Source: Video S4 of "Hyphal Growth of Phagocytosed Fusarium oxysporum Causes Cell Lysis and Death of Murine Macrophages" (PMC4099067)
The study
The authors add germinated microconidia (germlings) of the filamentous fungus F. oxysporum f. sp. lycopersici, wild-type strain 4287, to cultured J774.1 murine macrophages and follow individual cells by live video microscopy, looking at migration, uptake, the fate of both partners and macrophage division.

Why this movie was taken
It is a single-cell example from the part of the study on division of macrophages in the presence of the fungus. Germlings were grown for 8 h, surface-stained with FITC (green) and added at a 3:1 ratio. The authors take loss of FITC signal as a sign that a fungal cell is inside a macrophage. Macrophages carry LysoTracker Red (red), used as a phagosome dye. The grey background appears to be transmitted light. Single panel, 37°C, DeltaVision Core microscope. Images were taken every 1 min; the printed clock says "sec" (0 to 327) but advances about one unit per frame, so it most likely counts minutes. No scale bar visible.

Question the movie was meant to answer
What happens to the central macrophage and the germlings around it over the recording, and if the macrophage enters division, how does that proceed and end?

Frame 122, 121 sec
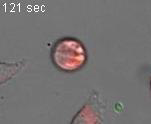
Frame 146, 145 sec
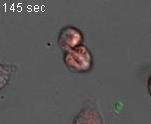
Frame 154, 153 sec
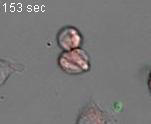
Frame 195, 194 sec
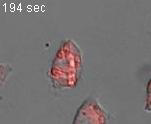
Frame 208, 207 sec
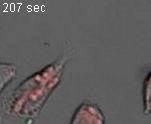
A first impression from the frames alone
A furrow persists for nearly an hour with a rigid, probably fungal body through it, then regresses. Seen: a furrow starts at 128-129 and two lobes are distinct by 133. A straight body lies across the waist at 140-146 and about 155-180. The waist opens between 186 and 187, and one outline then moves as a unit until 327. Established: material trapped in the cleavage plane can make cytokinesis fail and leave a binucleate cell. Inference: the walled body obstructed closure. Regression is well supported by later movement of the whole cell, but the obstruction is inferred from position alone.

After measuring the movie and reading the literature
Fungal rod bridges a macrophage division that reverses
One macrophage that had swallowed fungal cells began to split in two, stayed as a pair for about an hour with a stiff, probably fungal rod lying across the neck for part of that time, and then merged back into one cell, which is the event the authors made this movie to show.

The tests that would prove obstruction (membrane and nuclear markers, z-stacks, a fungal wall dye, matched controls) do not exist for this movie. The one count I could make does not establish it: among six divisions in the field, 2 of 2 with a body at the junction reversed against 1 of 4 without, p = 0.40.

What is seen concerns one cell. A macrophage that has eaten germlings rounds up and starts to divide. The furrow enters from one side at frames 128-129, with two lobes by 133. The neck reopens at 187-188 and the lobes become one cell, about 59 minutes after the furrow began. The outline measurement supports a narrow waist at 171-187 that is gone by 190; before 171 it is too uneven to help and the waist is scored by eye. The single cell then moves as a unit. Two nuclei are likely, but no nuclear marker was used.

A straight, stiff body about as long as the cell is wide lies in the dividing cell. It clearly crosses the neck at about 159-181 and probably at 143-147. It does not clearly cross while the furrow first forms, or at 148-156, and from 182 only its top is near the neck. 'Through the waist for nearly an hour' is therefore too strong: the furrow lasts an hour, clear spanning about 22 minutes.

Videos S3 and S4 are crops of Video S1, so they share one field. There, S3 divides with its elongated bodies in one daughter. A cell cut by the image edge reverses with a stained germling at the junction. An out-of-focus cell reverses with no fungus visible, which speaks against the simple reading. Two more separate. Video S2 shows no clear division.

The paper already reports this. Abstract, Results, Fig. 6E-H and the Video S4 legend describe daughters held by a hypha spanning both and fusing back into one; Fig. 6 shows this very cell, and 26% of 28 mitoses failed. The nearest other paper, Lewis 2012, describes the same event with Candida albicans in the same line, hyphae spanning every failed division, re-fusion at about 45 minutes, and controls that this movie lacks. Asbestos fibres are a non-living parallel.

The observation is real and the explanation plausible, mostly on published evidence. What is left is a timing detail in one cell.

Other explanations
1. Division failed for another reason (light, dye, stressed mitosis) and the rod slid through a neck already open: about 18%. For: crossing comes and goes; the top-right cell reverses after about 46 min without visible fungus. Against: 0.9% background failure in this line without fungus, though under that study's conditions.
2. Separation completed and sealed daughters re-fused: about 7%. For: the dark boundary at 150-158 looks complete in projection; the paper says the daughters 'fuse'. Against: a body runs across the neck afterwards, if it is in plane. Untested without a membrane dye.
3. Two sealed cells overlap: about 2%. Against: one outline with no internal border travels from 190 to 328.
4. The rod only appears to cross in projection: about 10%, overlapping with 1. No z-stack.

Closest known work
Nearest besides the source: PMC3430961, Lewis 2012 (opened in full): same macrophage line, same method; C. albicans hyphae span both daughters in all failures, cells fuse back at 44.6 min on average, mechanical obstruction proposed. Differs in the fungus.
PMC4099067 (source; passages and Fig. 6 opened): the same cell and conclusion.
PMC4891019 (passages opened): chrysotile fibres in the intercellular bridge, regression after 4-16 h, mislocalised cytokinetic proteins; some cells with a fibre in the bridge still divide.
PMC5355243 (passages opened): asbestos-induced binucleation by bridge regression; cites fibres sterically blocking cytokinesis.
PMC4936369 and PMC2535564 (search abstracts only): Salmonella-induced binucleation; distribution of Cryptococcus and beads at division.
Left as new: only the timing detail that clear spanning is intermittent in this one cell.

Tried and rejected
Association of a spanning body with failure: 2/2 against 1/4, p = 0.40; rejected as evidence. Waist ratio as a measure of the early furrow: rejected, too uneven before 171. Rod profiles: hand-placed, not independent detection. S3 as an independent control: rejected, same field. Top-right reversal as proof that fungus is unnecessary: rejected, out of focus. Extra divisions in S2: none clear in 36 frames. Late S1 pairs at top right and bottom middle were not counted, because no rounding followed by furrowing was shown. Repeated frames: none. PMC8053999: no match for division terms.

